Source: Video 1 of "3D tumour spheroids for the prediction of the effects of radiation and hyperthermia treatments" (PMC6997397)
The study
The authors grow spheroids from human cancer cell lines, treat them once with heat at 47 °C (thermal dose in CEM43, equivalent minutes at 43 °C), X-rays, or both, and follow them for three weeks.

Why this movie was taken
It is cited for heat treatment alone. The spheroid is most likely HCT116-4000 (human colorectal carcinoma, 4000 cells seeded, treated 96 h after seeding, then about 550 µm across). The exact dose is not given with the file; it is probably 240 CEM43, the heat-only dose in a set of four treatments matched for 2D clonogenic survival. One spheroid lies in a round-bottomed, ultra-low attachment well. Phase contrast (grey) is overlaid with propidium iodide fluorescence (orange-red), which marks dead cells; the dye stays in the medium, and material out of the focal plane may not show fluorescence. Single panel, IncuCyte, one image every 4 h; printed clock 0 d to 21 d. Scale bar 1.00 mm; field 4.34 x 3.25 mm.

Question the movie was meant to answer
How do the size, structure and dead-cell staining of a spheroid change over three weeks after heating, and where is the staining?

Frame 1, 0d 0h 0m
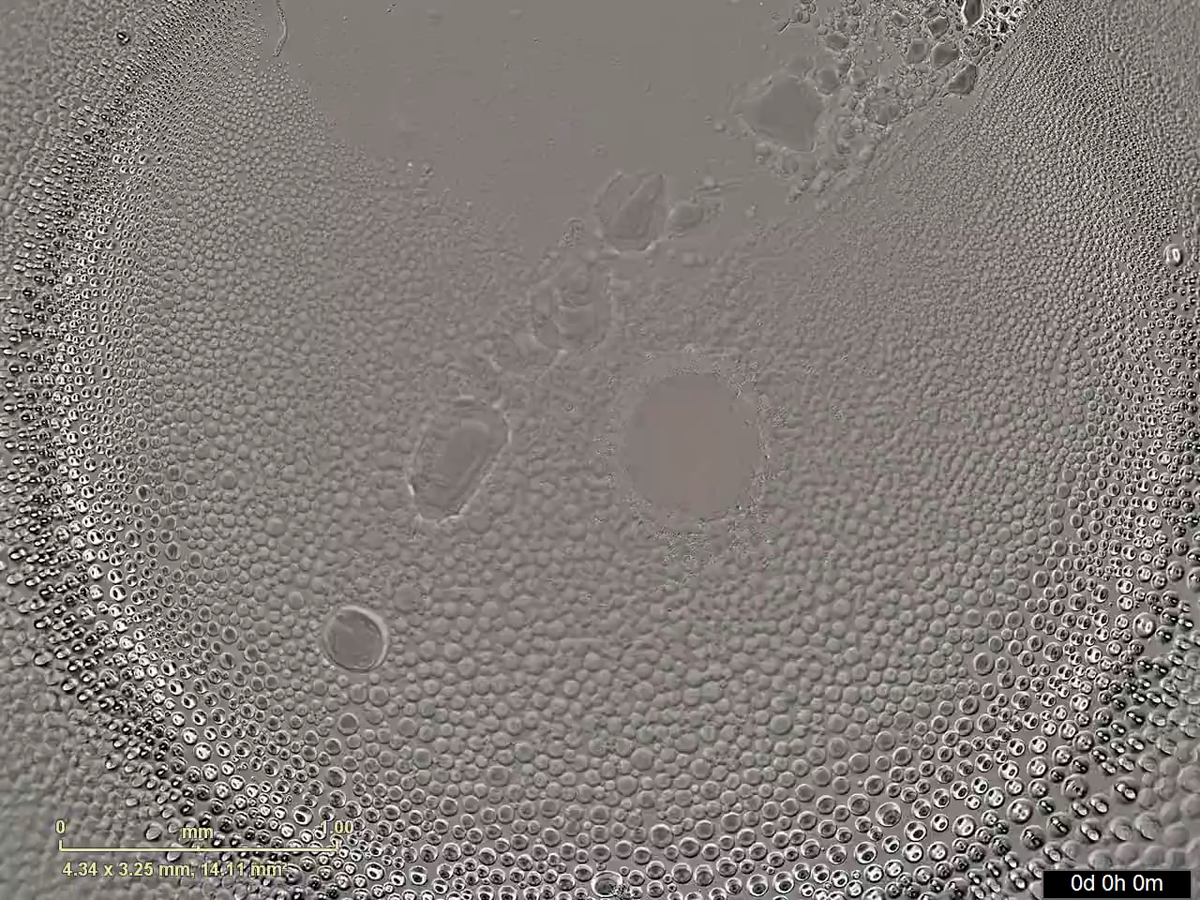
The system is a colorectal carcinoma spheroid, probably HCT116, in which thousands of cells adhere to one another because the non-adhesive well gives them nothing else to grip. In spheroids of this size, oxygen and nutrients enter from the outside, so proliferating cells typically form a rim around quiescent, often hypoxic cells; in other HCT116 spheroids the centre was hypoxic but viable on day 4 and necrotic from day 5 (PMC6218095). Heating at 47 °C unfolds proteins and damages membranes and the cytoskeleton; cells may die within hours or later, while survivors can repair their proteins and regrow. Because heat does not depend on oxygen as X-rays do, it can also kill hypoxic inner cells. Propidium iodide enters cells only after their membranes fail and then binds nucleic acids, so it reports dead cells, though not how they died.

At the start, the spheroid is probably the smooth, nearly circular body near the well centre, about 0.5 mm across, which fits the expected 550 µm. The body itself looks compact, but a patchy granular fringe surrounds it and is widest on one side, so some outer cells may already be loose. There is no distinct propidium iodide signal, only a faint tint. The surrounding beads, many tens of micrometres wide, are almost certainly condensation rather than cells; they blur the view, so early membrane damage cannot be excluded. Internal layers cannot be resolved.

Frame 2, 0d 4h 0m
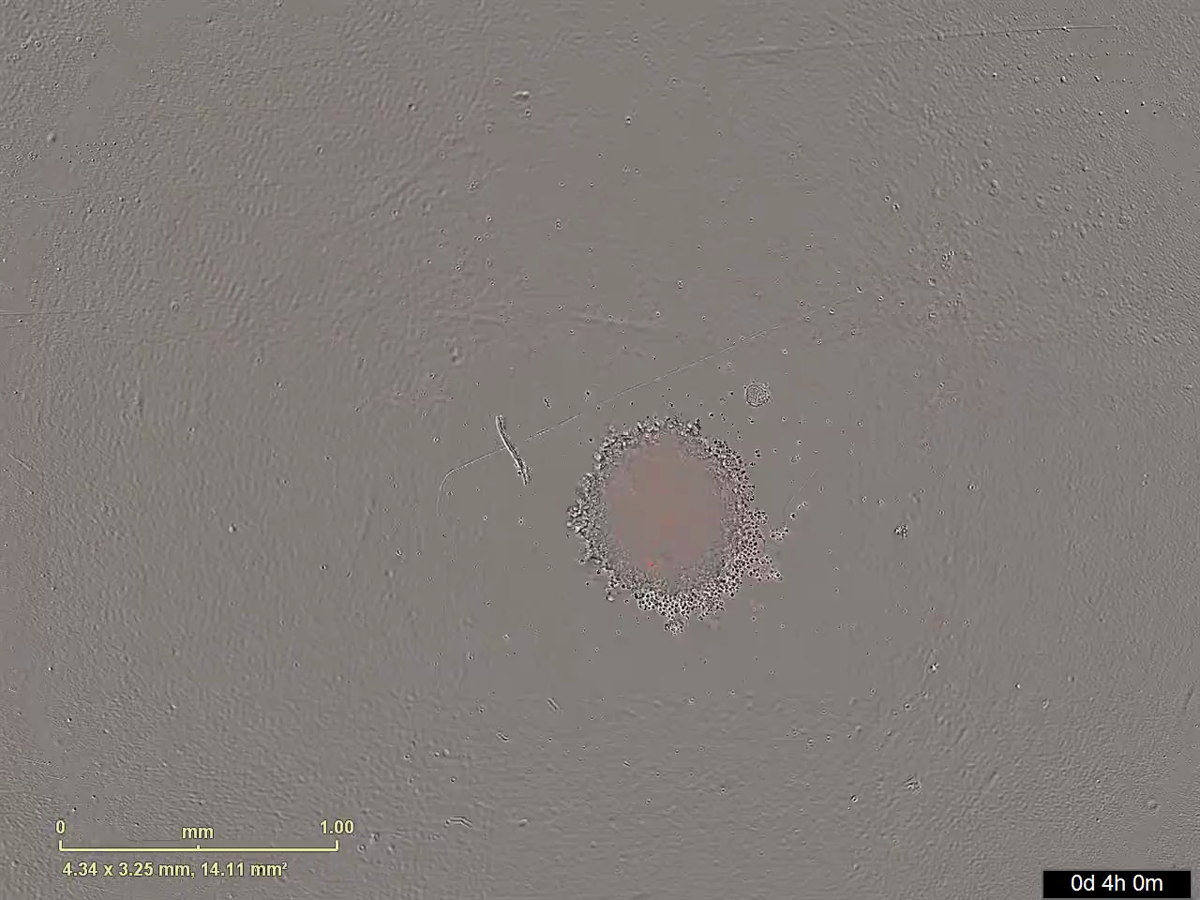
The outer cells of the spheroid are rounding up and losing their hold on their neighbours, while the main mass stays together. A still-cohesive body about 0.55 mm across now sits inside a loose collar of round cells, roughly 0.1 mm wide and thicker on one side, with a few strays beyond. Heat damage to the cytoskeleton and adhesion complexes probably causes this. The granular fringe at the start was probably already part of this collar, so when the loosening began is uncertain.

Propidium iodide now shows weakly and unevenly across the central body, with a small brighter patch near its edge and some in a shed clump, so some cells have lost membrane integrity. In this projection, the stain could lie in a pre-existing necrotic core or on the surface facing the objective. Most collar cells show little stain; they may be dying with membranes still intact, or be out of focus.

The cleared field confirms that the beads were condensation.

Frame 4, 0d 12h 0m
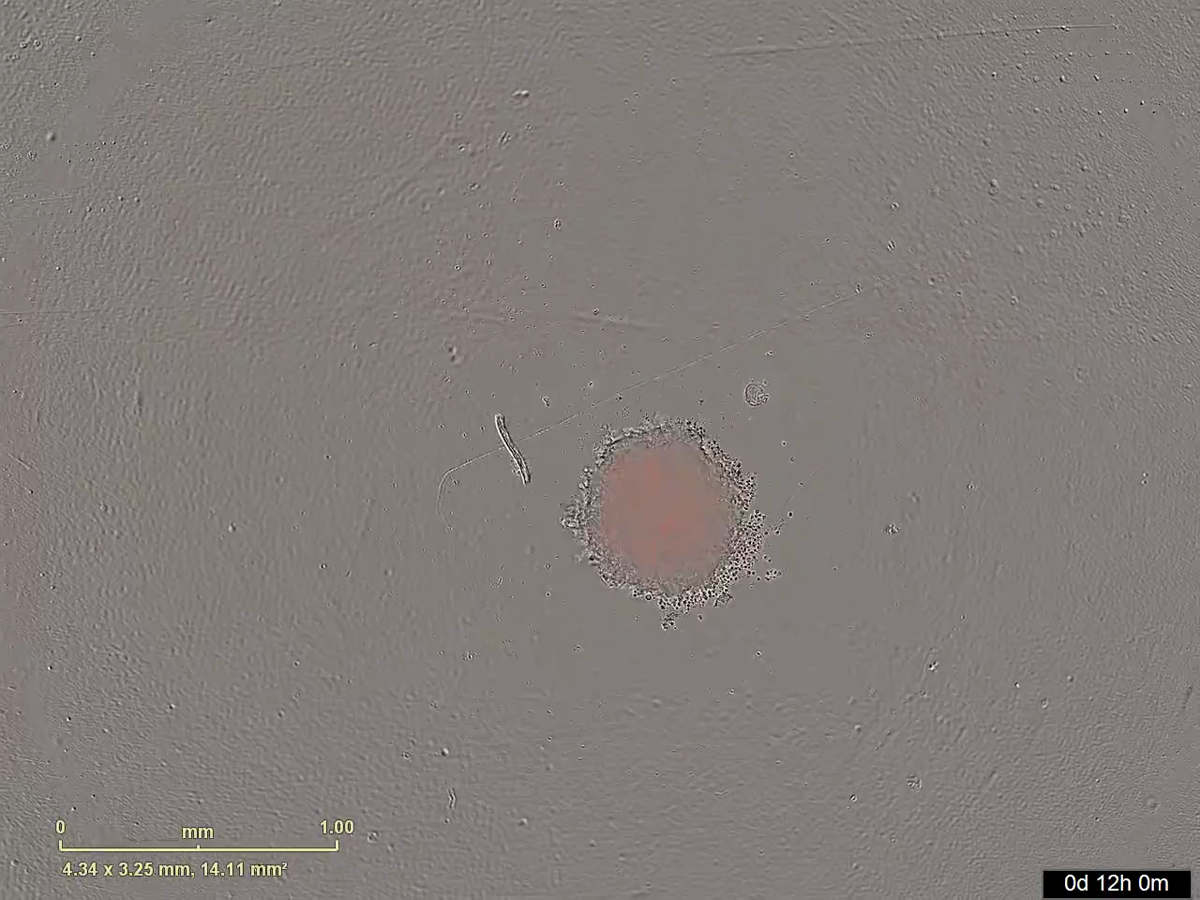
Dead cells are becoming detectable throughout the central mass of the spheroid. Propidium iodide has risen steadily since 4 h, from weak and patchy to a more even signal over a region about 0.5 mm wide, while the bright patch near the edge has faded. Delayed membrane failure in heat-damaged cells probably contributes, as protein damage and falling ATP can kill cells hours after heating. Slow dye penetration into cells that were already dead, including any earlier necrotic core, could give the same rise, and the projection still cannot separate the core from the surface.

The collar has thinned modestly and its outline has drawn in slightly, but its round cells remain mostly unstained, so shedding is not accelerating. Some loose cells may be re-adhering, settling closer down the curved well, or breaking up; the frames do not decide. The central body shows no clear growth, and its cohesion despite the staining suggests that dead cells remain held together by junctions and matrix.

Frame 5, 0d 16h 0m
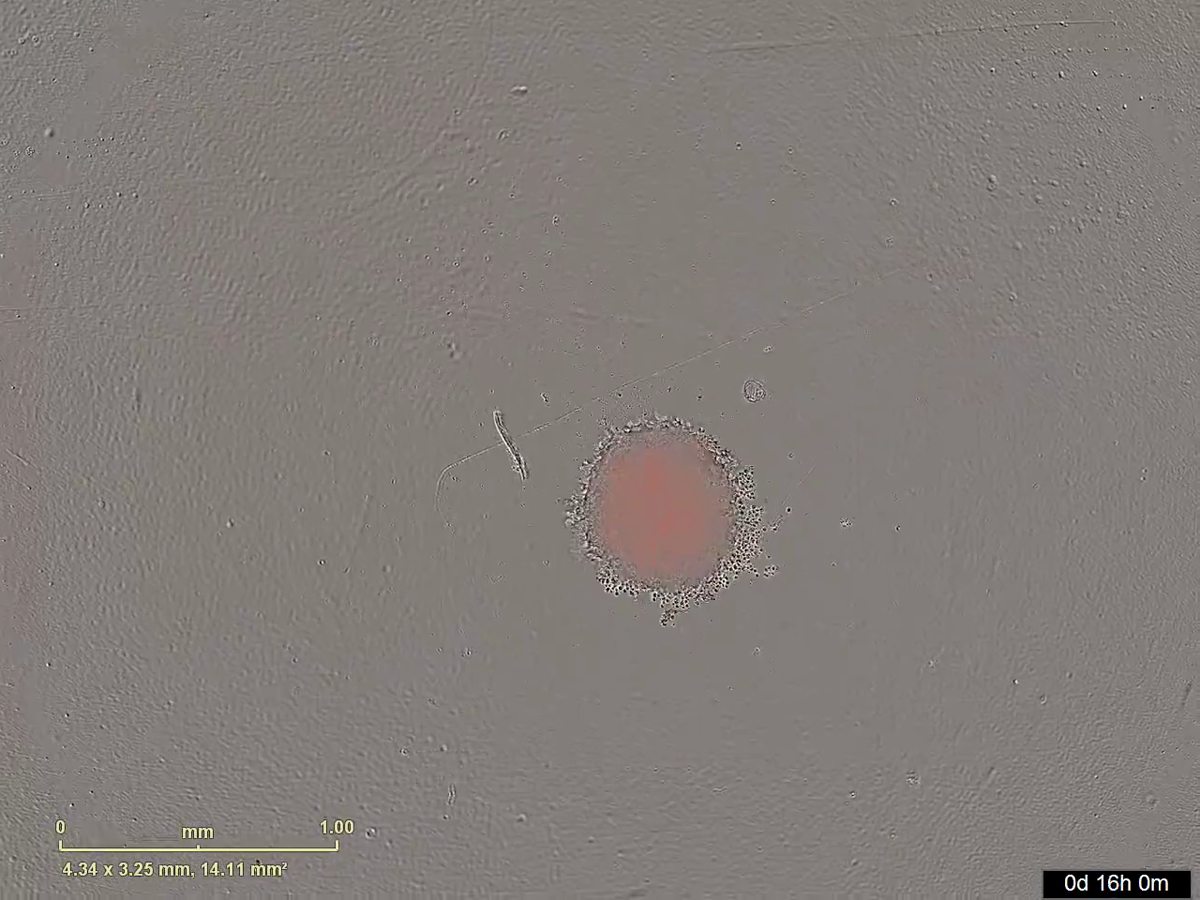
Membrane failure, or dye reaching cells whose membranes had already failed, continues to progress inside the spheroid. Over these 4 h propidium iodide brightens by about half across the same region, about 0.5 mm wide. It keeps the centre-weighted profile it has had since 4 h, so the staining deepens in proportion everywhere and does not spread outward. That gradient fits a core richer in dead cells, where poor oxygen and nutrient supply could have left heated cells short of ATP for repair. It is not proof of one: a sphere is thickest at its middle, so evenly scattered dead cells would also look brightest there, and out-of-focus light smooths the profile.

The collar keeps nearly the same extent, and its clusters of round cells stay in place with little stain apart from faint traces along part of the rim. Most detachment therefore probably happened early, with little further shedding now. The central mass neither grows nor breaks apart, so there is no sign of regrowth yet, and unstained margin cells cannot be assumed to be survivors.

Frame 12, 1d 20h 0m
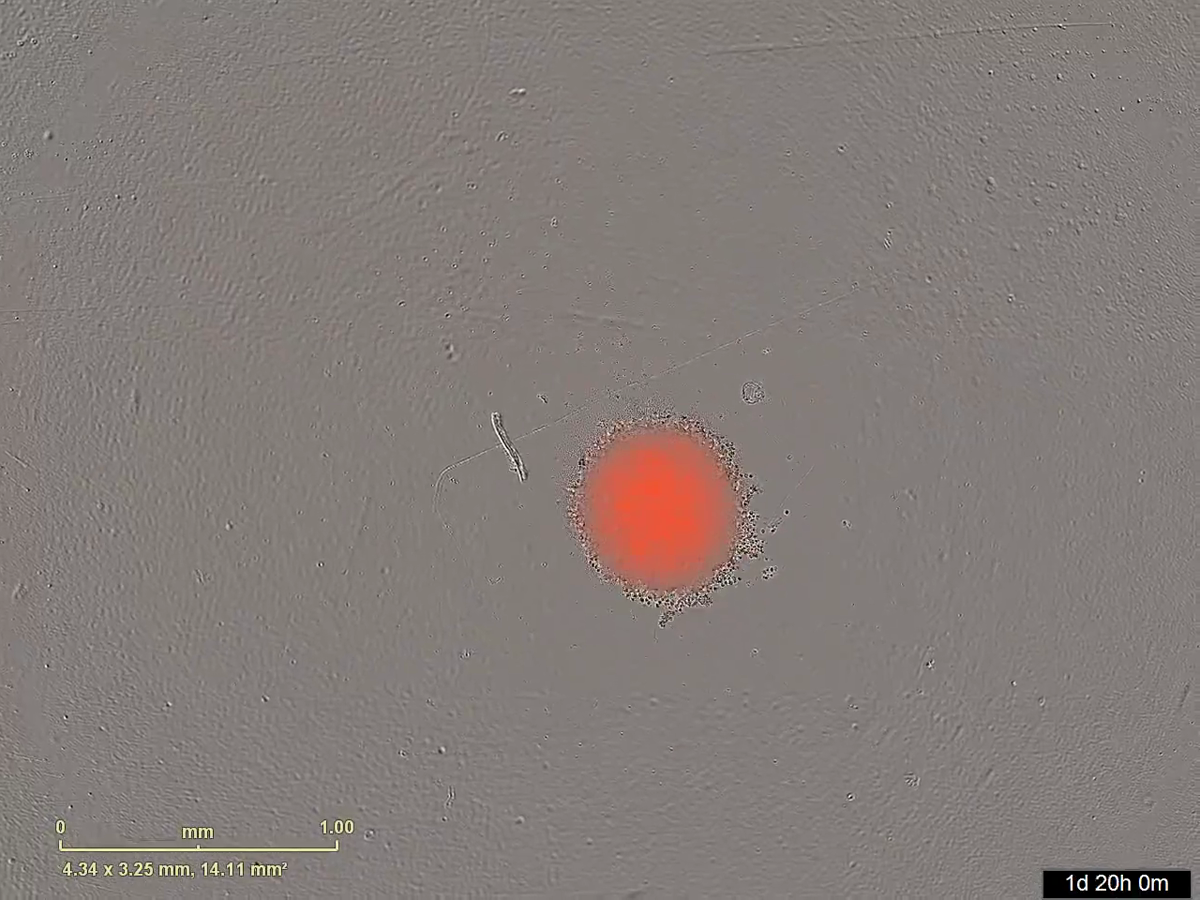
The spheroid's cells are losing membrane integrity in growing numbers, and late in the second day the stained zone begins to spread outward. Propidium iodide at the centre climbs almost steadily from 16 h without a pause, reaching about three and a half times its earlier level. Until about 36 h the profile only scales up, which either continuing deaths or slow dye penetration could explain. From about 32 h the signal summed over the spheroid rises about twice as fast, and by 44 h the stained zone is measurably wider, about 0.48 mm at half maximum instead of 0.44 mm. Brighter glow alone would scale the profile without widening it. Because dye from the medium should reach dead cells nearest the surface first, late staining of outer layers favours new deaths, probably heat-damaged cells failing after repair falls short, or apoptotic cells becoming leaky. The bright centre still cannot be assigned to a core.

The collar stays in place, but its round cells give way to finer, darker grains with faint stain, suggesting that shed cells are shrinking or fragmenting. The central mass holds its size and outline, so death outpaces disassembly and no regrowth is visible; a few unstained survivors at the margin could easily be hidden.

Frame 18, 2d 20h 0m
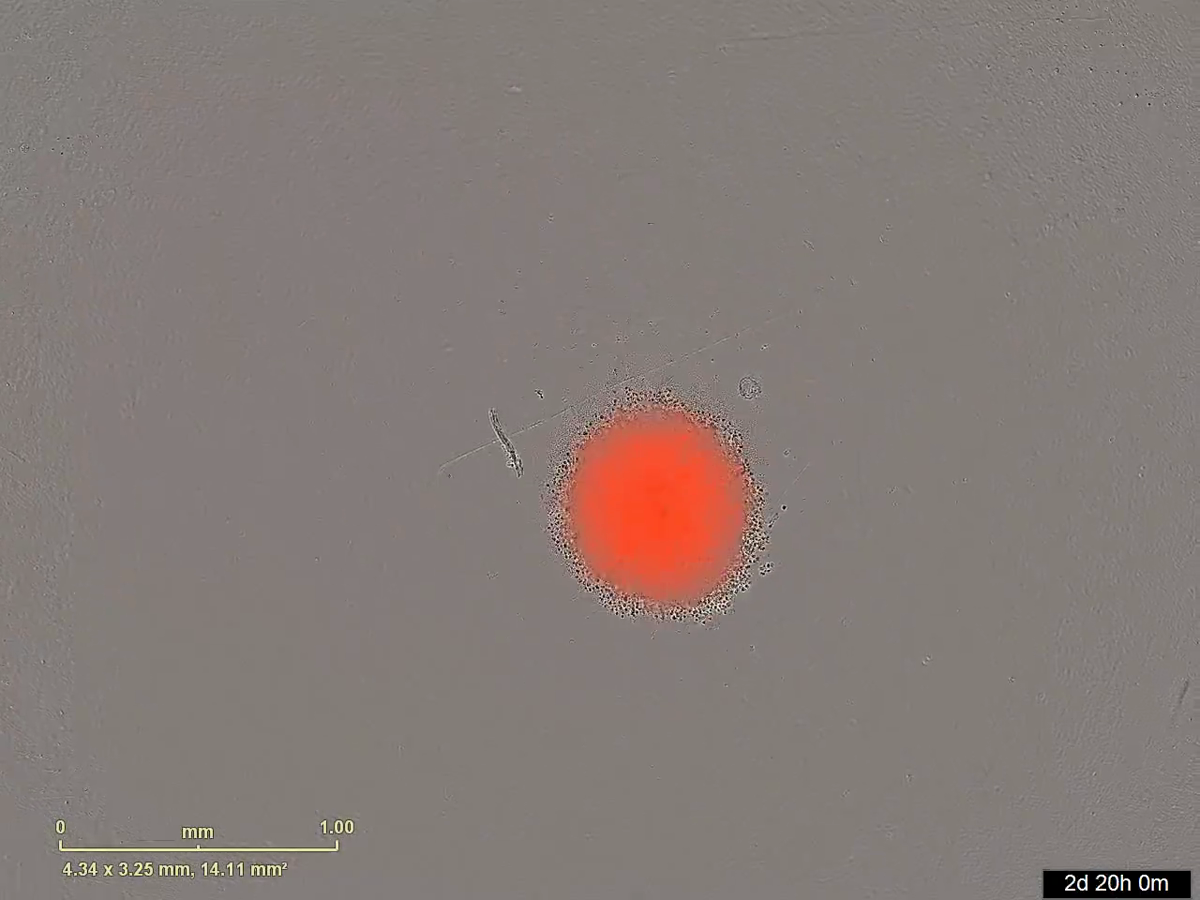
The spheroid is now expanding as its burden of dead cells rises. Over 24 h the propidium iodide area widens gradually from about 0.55 to 0.65–0.7 mm, and the collar moves out with it, from roughly 0.7 to 0.8 mm or slightly more, keeping a similar width. Because the grainy outer boundary also moves, brighter glow alone cannot explain the wider stain.

Weakening junctions probably let the dying mass loosen and flatten on the curved well floor, and cells that lose ion control may also swell. Proliferation by hidden survivors could contribute, but no compact unstained rim is visible to support it.

Propidium iodide strengthens steadily and now forms a broad bright plateau reaching close to the collar, consistent with dead cells well beyond a small core, though near-saturated signal and projection hide the true depth profile. The collar becomes more even and engulfs an outlying clump, but its grains stay mostly weakly stained, and there is no burst of shedding.

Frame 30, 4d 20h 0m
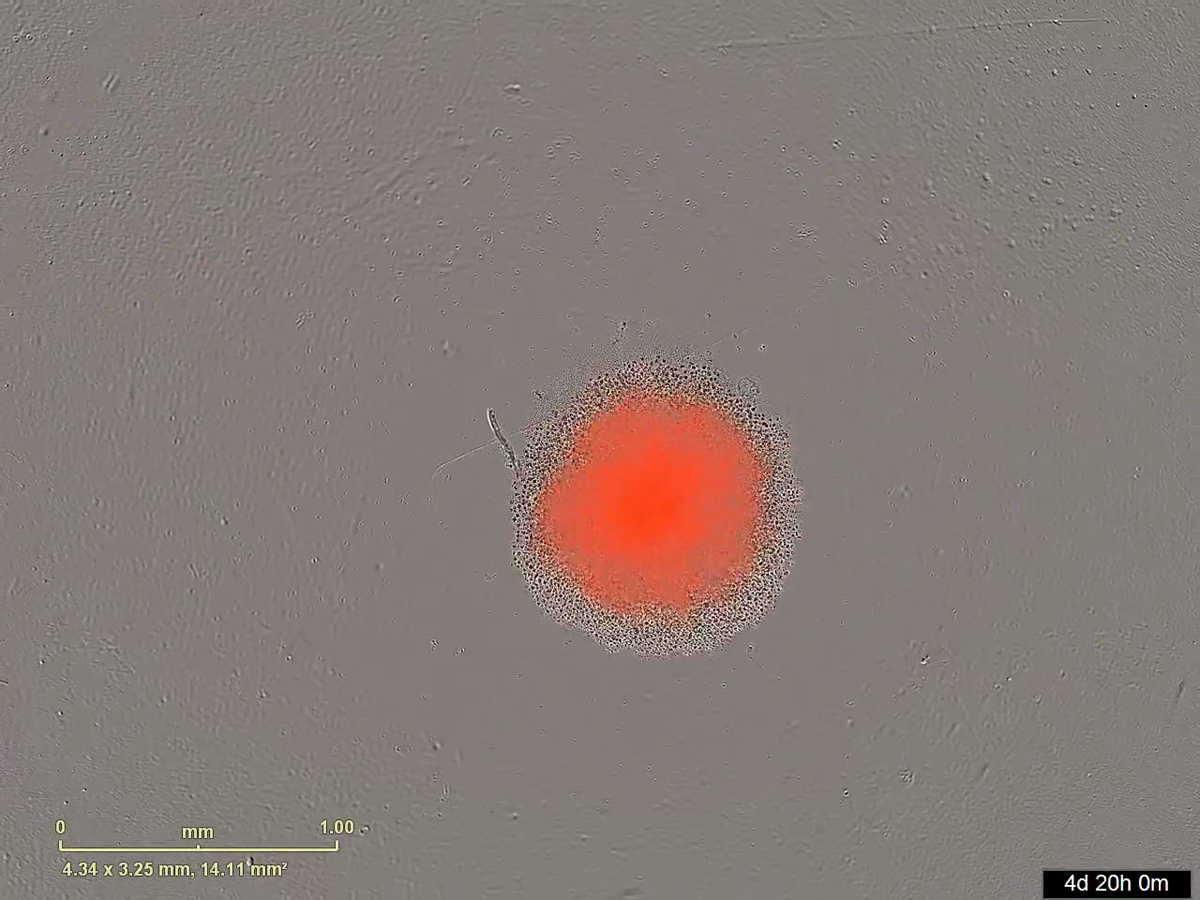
The spheroid is spreading into a wider, looser body, and the weakly stained collar now grows faster than the stained mass inside it. Over these two days the outer boundary widens steadily from about 0.8 to 1.05–1.1 mm and the collar becomes nearly twice as wide, while the propidium iodide area grows only to about 0.8 mm. From about the fourth day that area loses its smooth round edge, becoming lobed and grainy, with a bright centre over a paler periphery.

One reading is that dead tissue is disintegrating and slumping down the well, with nucleic acids degrading so that less dye binds. The other is that survivors are multiplying around, or over, a dead interior. My earlier argument against regrowth is therefore weaker: an unstained zone is now wide, though loose rather than compact. Its sharply focused grains make defocus a poorer excuse for weak stain, but a thin layer could fall below detection. Continued expansion with renewed compaction would favour survivors.

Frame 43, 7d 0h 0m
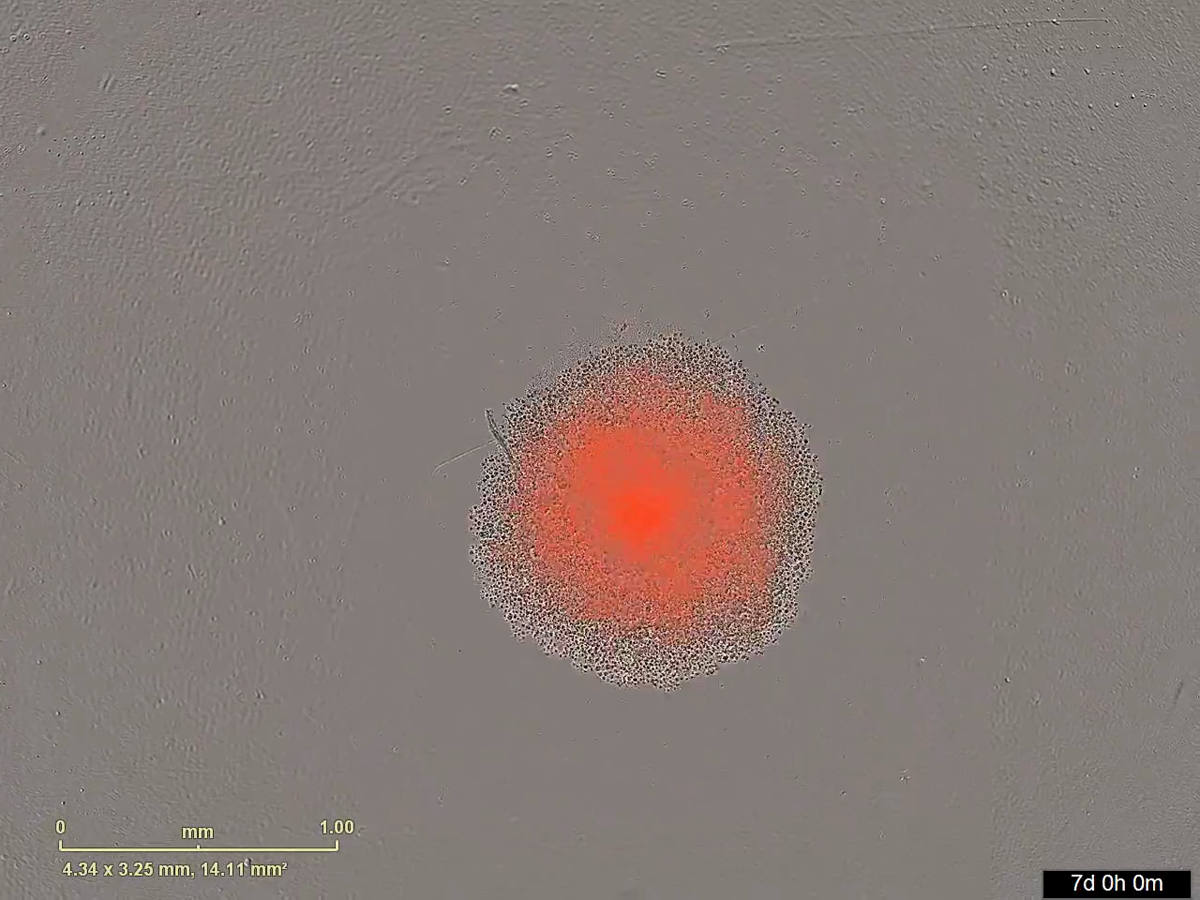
The spheroid keeps loosening into a broader, probably thinner heap, and the compact rim expected of regrowth has not appeared. Over these 52 h the outer boundary widens fairly steadily from about 1.05 to 1.25–1.3 mm, advancing past a stationary fibre at its edge, while the margin remains granular.

The propidium iodide area widens to nearly 1 mm but becomes paler and more mottled, and its brightest part contracts toward the centre. The signal summed over the heap hardly changes while the centre dims by about a sixth. The paling therefore looks mainly like dead material spreading into a thinner layer, without a large net loss of stained nucleic acid or a large wave of new deaths. Some loss balanced by a few new deaths could give the same sum, and near-saturated signal earlier makes the comparison approximate. Dimming does not mean dead cells recover.

Spreading alone could suffice: a 0.55 mm sphere redistributed over this area would average roughly 70 µm thick, only a few cells deep. Steady expansion and a persistent weakly stained edge still allow some survivors to proliferate. My phrase "slumping down the well" was misleading, because outward spread from the lowest point would run slightly uphill as a pile flattens.

